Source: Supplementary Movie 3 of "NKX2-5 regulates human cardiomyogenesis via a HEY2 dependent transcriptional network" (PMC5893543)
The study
The authors delete NKX2-5 in human embryonic stem cells, differentiate the cells into cardiomyocytes in culture, and test what the gene and its candidate downstream factors do.

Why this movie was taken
It belongs to the genetic add-back experiments. The cells are HES3-derived, lack NKX2-5 (both copies replaced by eGFP), and carry NKX2-5 fused to a modified estrogen receptor domain, expressed from the GAPDH locus (GAPTrap). The drug 4OHT switches on the fusion protein; in these experiments it was added from day 5. Two scenes follow one another, both cardiac monolayers at day 14: first without 4OHT, then with 4OHT. The first frame is a transmitted-light view and the last is green; green is presumably eGFP, marking cells with an active NKX2-5 locus. Whether each scene has both views is not stated. No clock, frame rate or scale is given.

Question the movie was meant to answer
How do the monolayers move in each scene, and does contraction across the field differ without and with 4OHT?

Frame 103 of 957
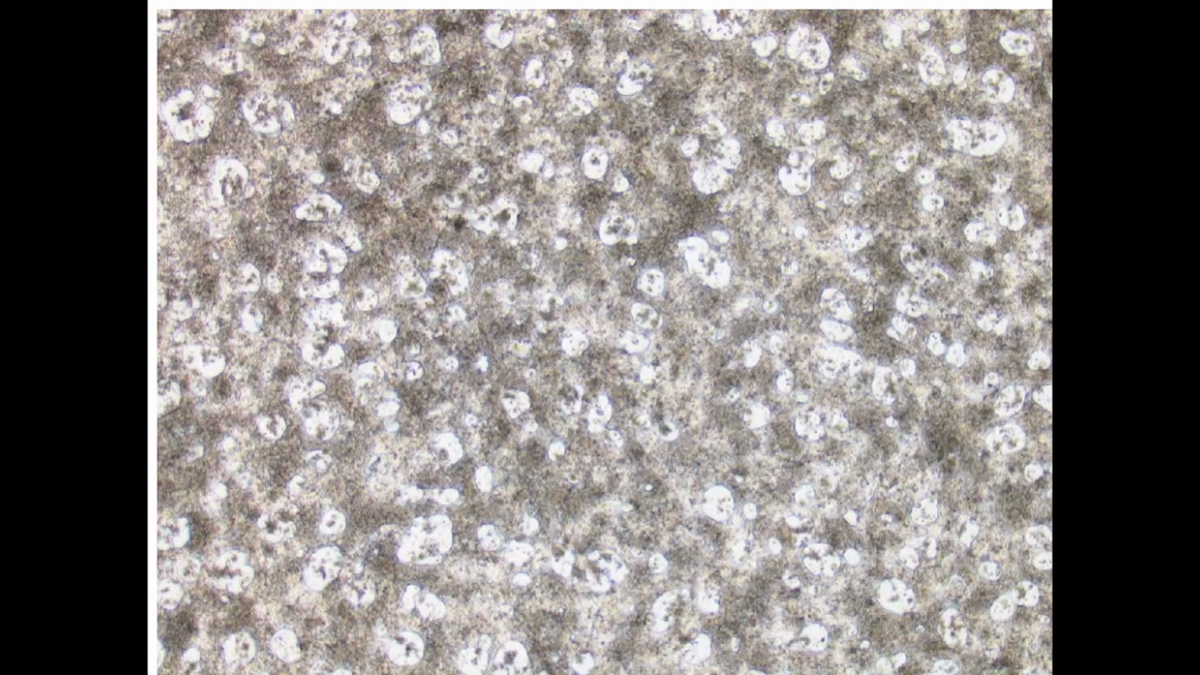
The culture is a dense sheet of human cardiomyocytes, probably with some non-muscle cells, 14 days into differentiation. Heart muscle cells normally fire action potentials that let calcium in and trigger further release from internal stores, so the sarcomeres shorten. Gap junctions pass the excitation between neighbours, and adhesive junctions transmit the force, so a well-coupled sheet beats as one.

NKX2-5 helps run the gene programme behind this machinery, and these cells lack both copies. Their add-back protein is made continuously from the GAPDH locus, but without 4OHT such receptor fusions are typically held inactive by chaperones, largely outside the nucleus. This first scene, given as the no-drug one, should therefore show cells working essentially without NKX2-5. The comparison asks whether restoring its activity from day 5 changes how contraction is shared across the field.

The cells have survived and packed into a nearly continuous, granular layer, its darker patches probably thicker or more crowded. Many rounded bright areas, some clustered and holding dark specks, interrupt it; they are probably gaps or thin spots with cells or debris inside, though fluid-filled blisters are possible. The absence of NKX2-5 has thus not prevented a sheet from forming, but one still frame cannot show whether it beats, or how synchronously.

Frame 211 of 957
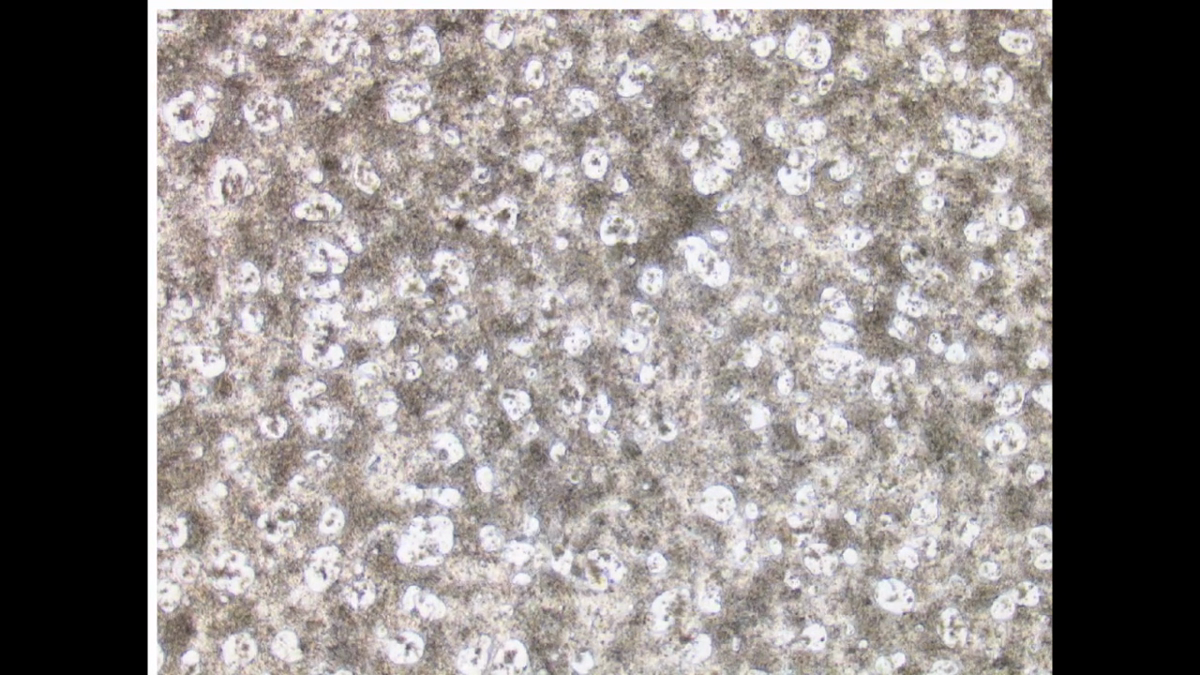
The sheet is beating weakly, in small waves that pass between neighbouring patches. About three and a half cycles run through this interval, one every 30 frames or so. The gaps shift by roughly 0.2% of the field's width, a small fraction of a large gap's diameter, and return each time, so the cells shorten and the attached layer recoils without visibly changing its architecture.

Patches move at the same rate but at different phases: some are shortening while others nearby are relaxing. The phase slides steadily from one patch to the next over short distances, as expected if excitation is relayed cell to cell, but it runs in different directions in different parts of the field. The cells are therefore neither silent nor beating as one. Missing NKX2-5 activity could act through weak excitation, calcium handling, sarcomeres or coupling, but transmitted light cannot separate these, and the 4OHT scene is needed before linking the weakness to NKX2-5.

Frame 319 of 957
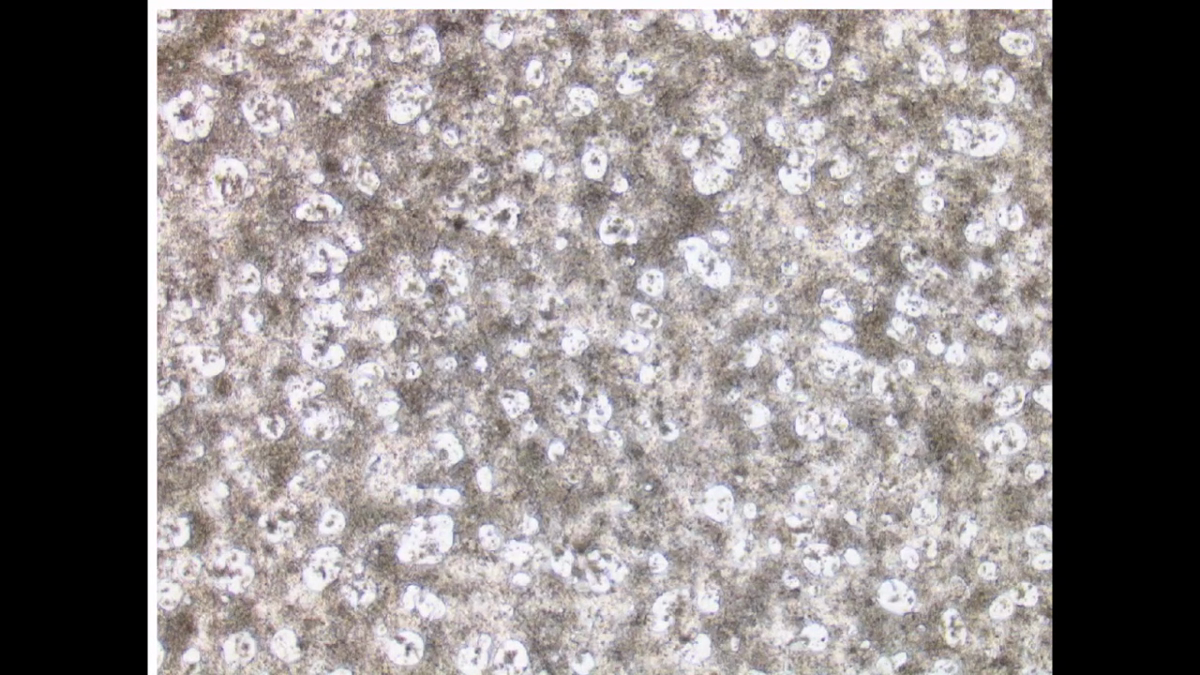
The sheet keeps the same weak, regular beat, about one cycle every 30 frames and three and a half cycles in this stretch. Each patch repeats its own small movement and keeps its place in the sequence from beat to beat, so the pattern is organised and not random twitching. Some places are always out of step with their neighbours: small wavefronts run in several directions and meet, break or curl at points that stay nearly fixed between beats.

A shared rate with disordered phase suggests that excitation does pass between these cells, but along broken or winding routes. Patchy gap-junction coupling, islands of poorly excitable or non-muscle cells, or small re-entry circuits could each produce this. The pull is weak, moving tissue only about 0.2% of the field's width, so neighbouring patches may also cancel some of each other's force. This fits missing NKX2-5 activity, but few muscle cells in this field could look similar.

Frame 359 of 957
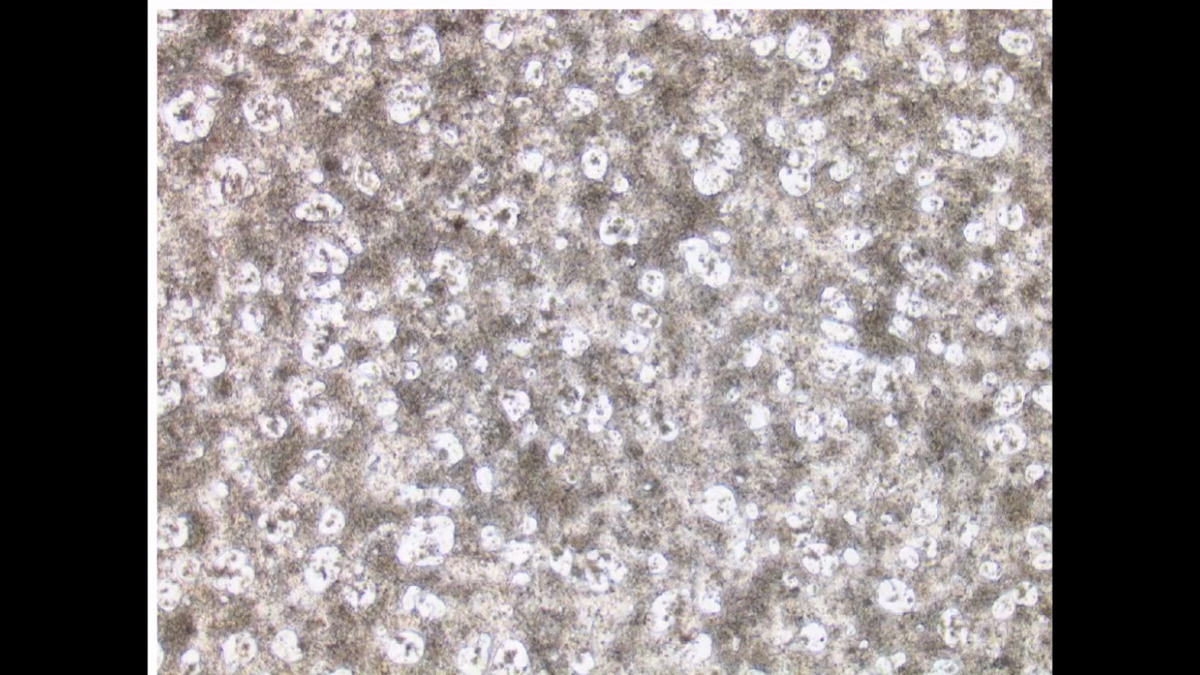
The sheet goes on beating weakly and out of step, with a little over one cycle here at the same interval of about 30 frames. The gaps keep their general outlines, but their edges shift slightly and return, and different patches do so at different moments.

Small patches of the granular layer darken and lighten in the same rhythm. Cardiomyocytes thicken as they shorten, so this shading probably marks groups of cells contracting in turn, with little sideways pull on the gaps beside them. The cells are therefore excitable and their sarcomeres work to some degree. What the sheet lacks is strong force and a common front. Poor sharing of excitation would explain the many small waves, and weak contraction would explain how little they move the tissue; both may be present. Sparse muscle also remains possible, and the 4OHT scene remains the necessary comparison.

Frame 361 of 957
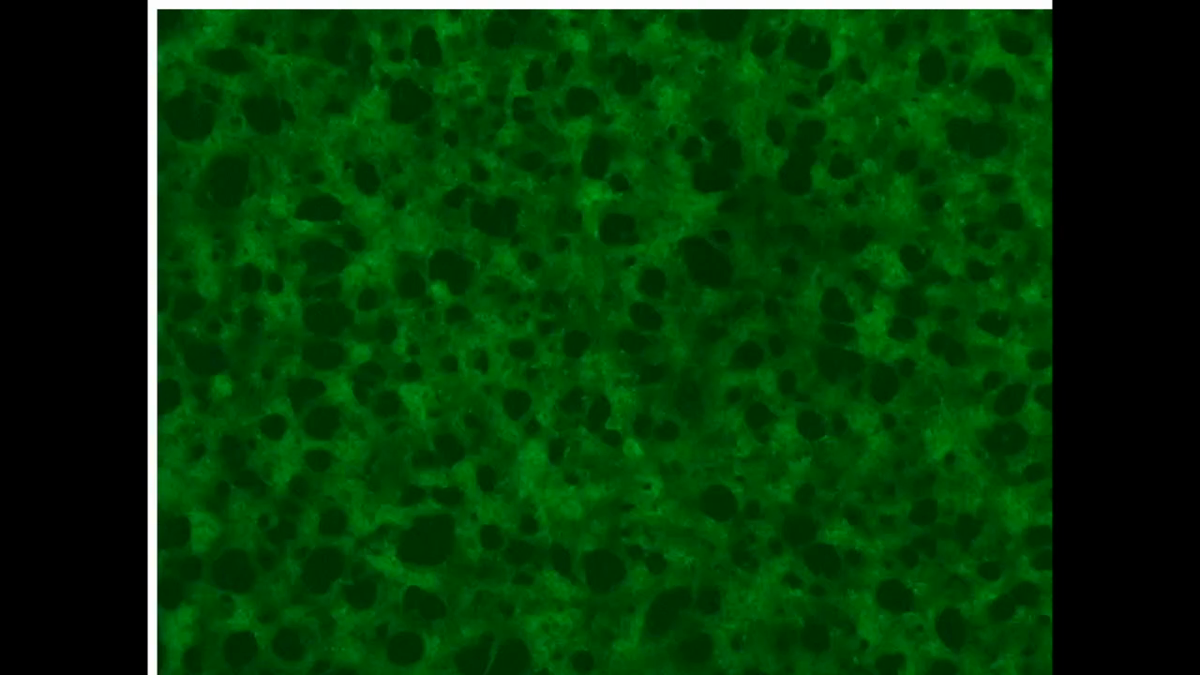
Most of the sheet consists of cells with an active NKX2-5 locus: eGFP fills the layer around the gaps almost continuously. The view has switched from transmitted light to fluorescence in the same field, as the matching gaps show, so the cells have not just turned on. Both gene copies encode eGFP, so the signal shows that cells entered the cardiac programme and use the locus, not that they have NKX2-5 protein or working sarcomeres.

This weakens my earlier suggestion that sparse muscle explains the weak beat. Low force or broken relay of excitation among committed cardiac cells now looks more likely. Brighter patches could be thicker layers or stronger expression.

The gaps are dark, with a few spanned by thin eGFP-positive strands, which supports holes or very thin spots; the specks inside are probably debris or eGFP-negative cells. This switch cannot reveal motion.

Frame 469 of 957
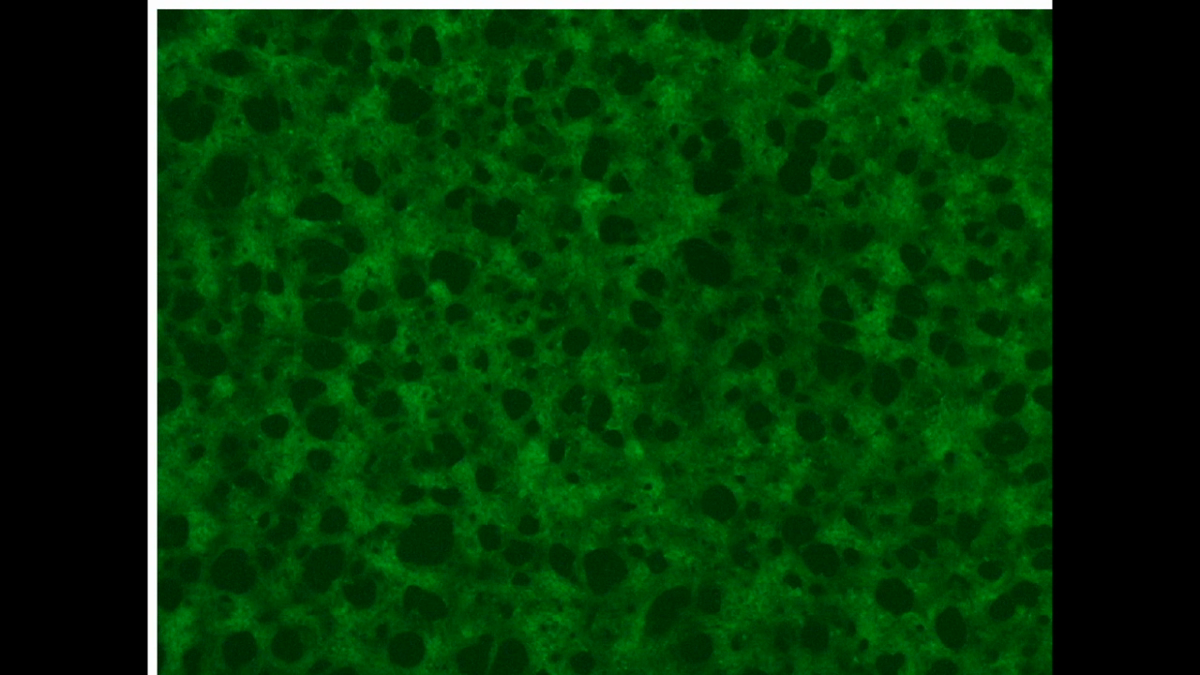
The eGFP-positive sheet is itself beating weakly, at about one cycle every 31 frames, so the rhythm seen in transmitted light belongs to a layer rich in cells using the NKX2-5 locus. More than three cycles pass. Gaps and the cell bridges around them shift by about 0.2% of the field's width and return, with neighbouring patches again moving at different phases. The areas around the thin strands move even less, so cells on either side are pulling only lightly or partly against each other. Finer texture appears early and then persists with the gaps in place, so this is a sharper image rather than cells remodelling.

A shortage of cardiac cells is now a poor explanation. Committed cells contract, but with little force and without a common front. eGFP is long-lived and does not report calcium, so the movement cannot say whether excitation, calcium release, sarcomeres or coupling is the weak step.

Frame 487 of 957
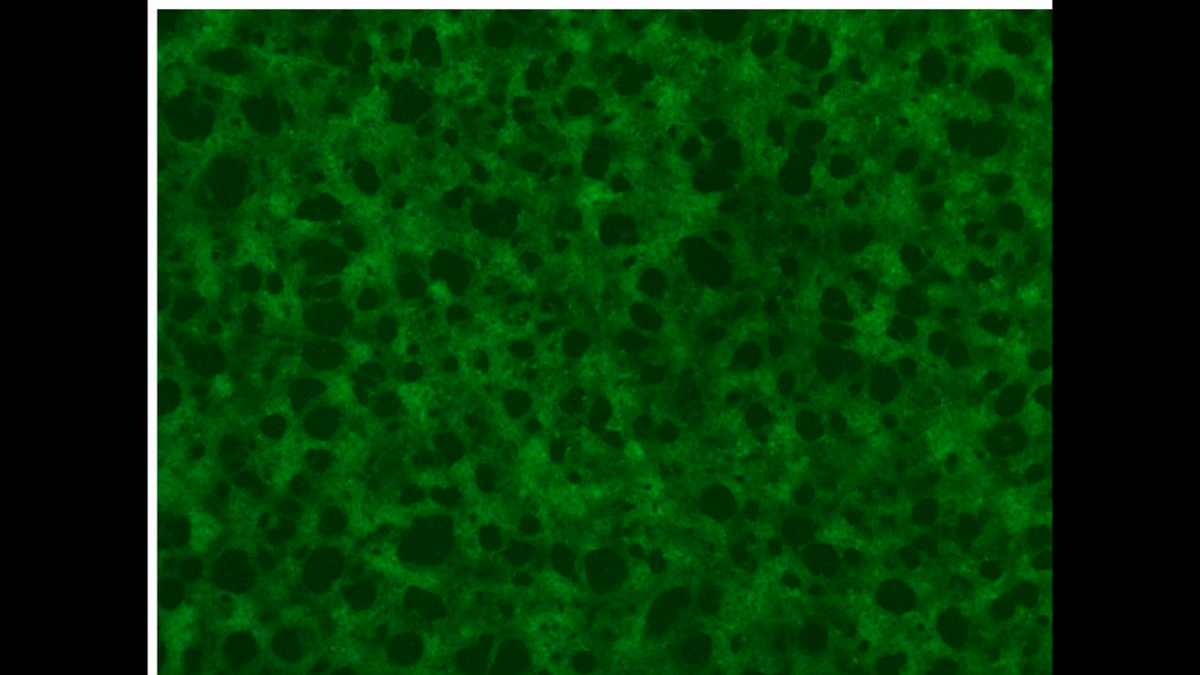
The eGFP-positive sheet passes through a little over half of another weak beat. Patches drift away from where they began, some one way and some the other, and several have reversed by the end, at the pace of the earlier cycle of about 31 frames. The displacement is still only about 0.15% of the field's width, so gap outlines look nearly fixed from moment to moment.

The sheet is therefore not simply resting between beats: at any moment some patches are shortening while others recover. In a well-coupled monolayer, most cells of so small a field would shorten together and then rest together. Here the activity stays spread out in time, which favours slow or interrupted relay of excitation. That could come from few or poor gap junctions, low excitability or small re-entry circuits, and weak sarcomeres could add to it. The steady eGFP fits cells that still use the NKX2-5 locus, whatever their contractile state.

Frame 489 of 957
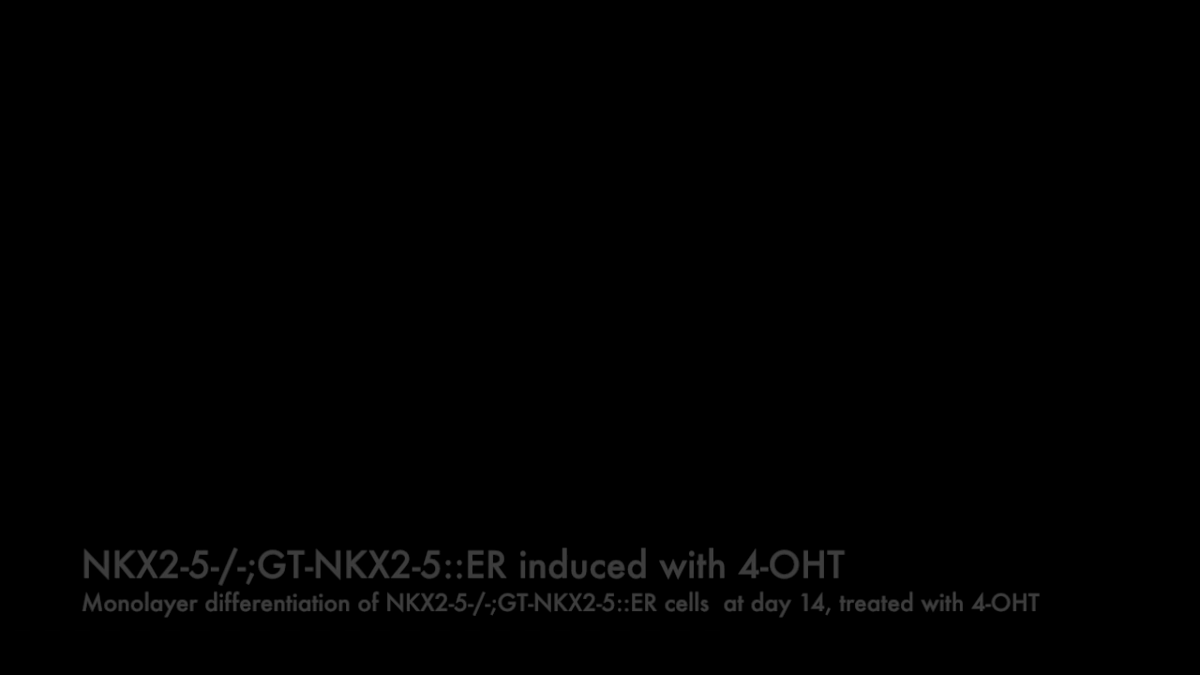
The movie now passes to cells in which NKX2-5 activity should be restored: a title announces the same null, add-back line at day 14 treated with 4OHT. No cells are visible, so the cut says nothing about motion. The untreated scene ends having shown only weak, broken waves of contraction.

In other receptor fusions of this kind, 4OHT binds the modified receptor domain and frees it from chaperones, letting the protein act in the nucleus. With drug from day 5, NKX2-5 could have had about nine days to act on its target genes. If lost NKX2-5 activity explains the weak, disordered beat, the treated sheet should shorten and recoil more strongly, with neighbouring regions moving in better order.

Both native gene copies still encode eGFP, so eGFP will mark locus activity, not the add-back protein. Any difference could also reflect a separate culture or the drug itself, which two scenes alone cannot exclude.

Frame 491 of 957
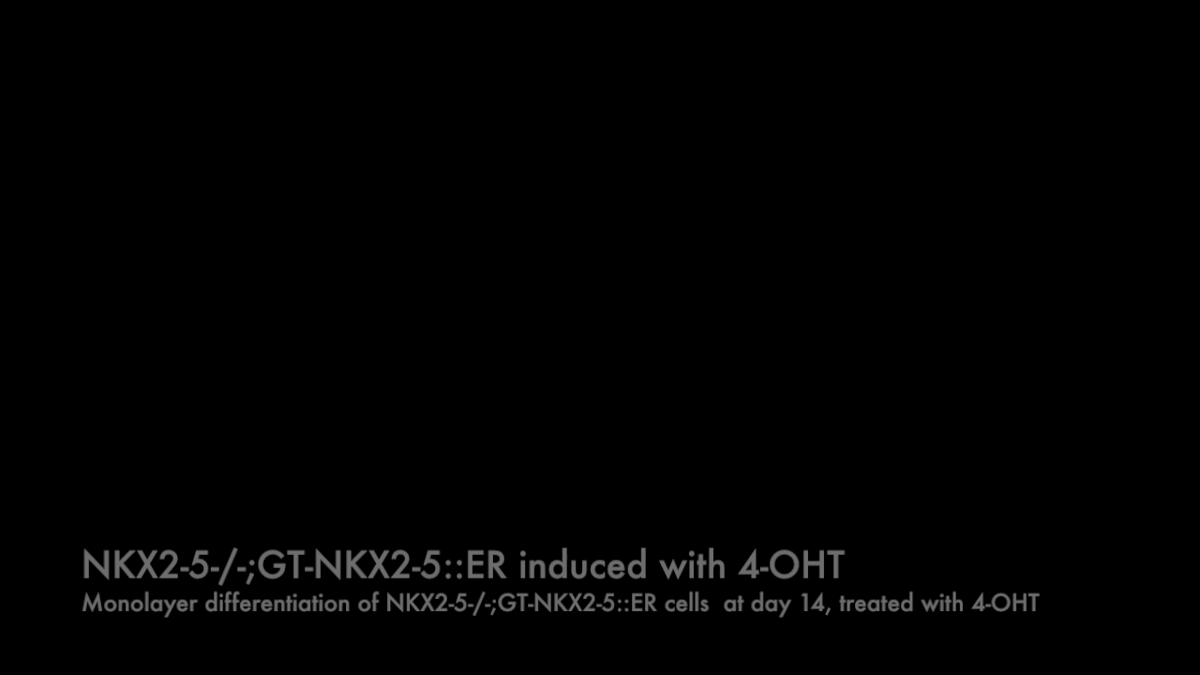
The 4OHT-treated cells have not come into view: only their title is still fading in, so this interval says nothing about contraction, cell coupling or eGFP in the treated sheet. The contrast with the untreated scene remains open.

When the cells appear, the way they move will matter as much as whether they move. Shortening across the whole field would suggest that restored NKX2-5 activity supports excitation, force and coupling together. Scattered patches beating out of step would suggest that cells can contract but share the signal or force poorly, and a quiet sheet would count against restoration being enough by day 14. Drug arriving at day 5 acts on cells already on the cardiac path, so any recovery would probably reflect NKX2-5's role in later maturation rather than in the first commitment to heart muscle.

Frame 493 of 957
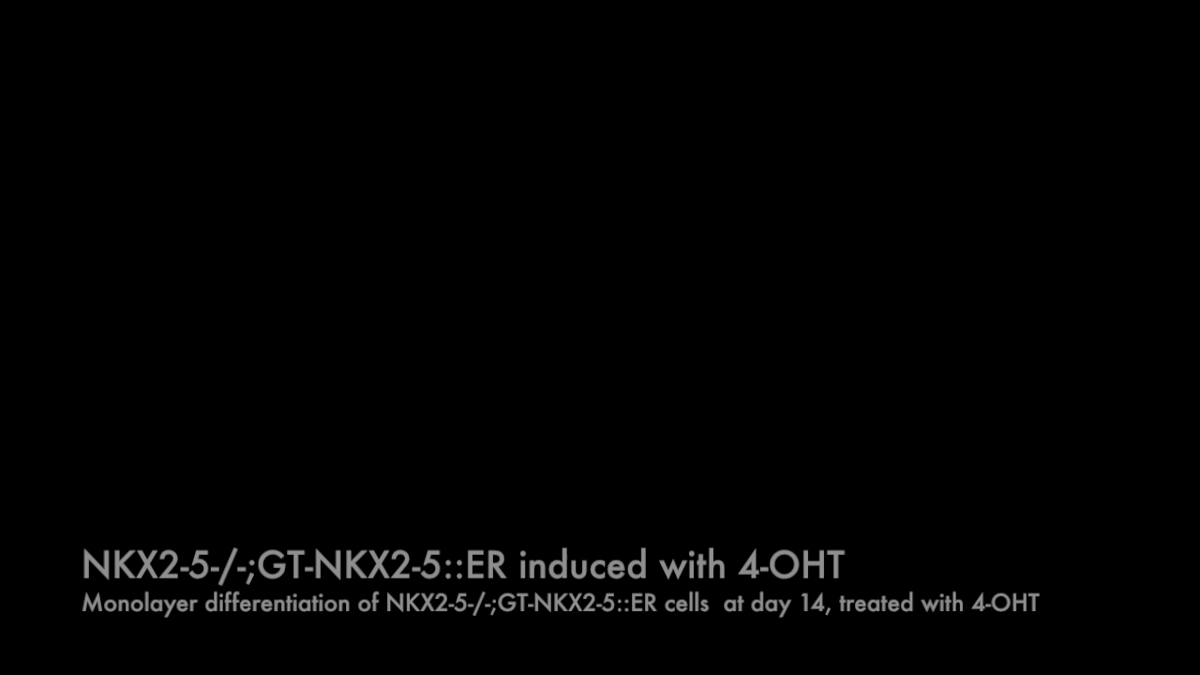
The 4OHT-treated cells are still out of view behind their title, so this interval shows nothing about how the treated sheet contracts, couples or expresses eGFP, and the comparison with the weakly beating untreated sheet stays open.

Because the fusion protein is made from the GAPDH locus, which is active in nearly all cells and keeps driving inserted genes in many differentiated cell types (PMC5032031), 4OHT should free it in any non-muscle cells as well as in cardiomyocytes. If the treated sheet beats more strongly, some of that gain could therefore come indirectly, through altered neighbours, and not only from NKX2-5 acting inside each muscle cell. The fusion's level is also set by GAPDH and the drug rather than by the heart's own controls, so a partial rescue would not necessarily mean that other lost factors are needed; the dose or timing could simply be wrong.

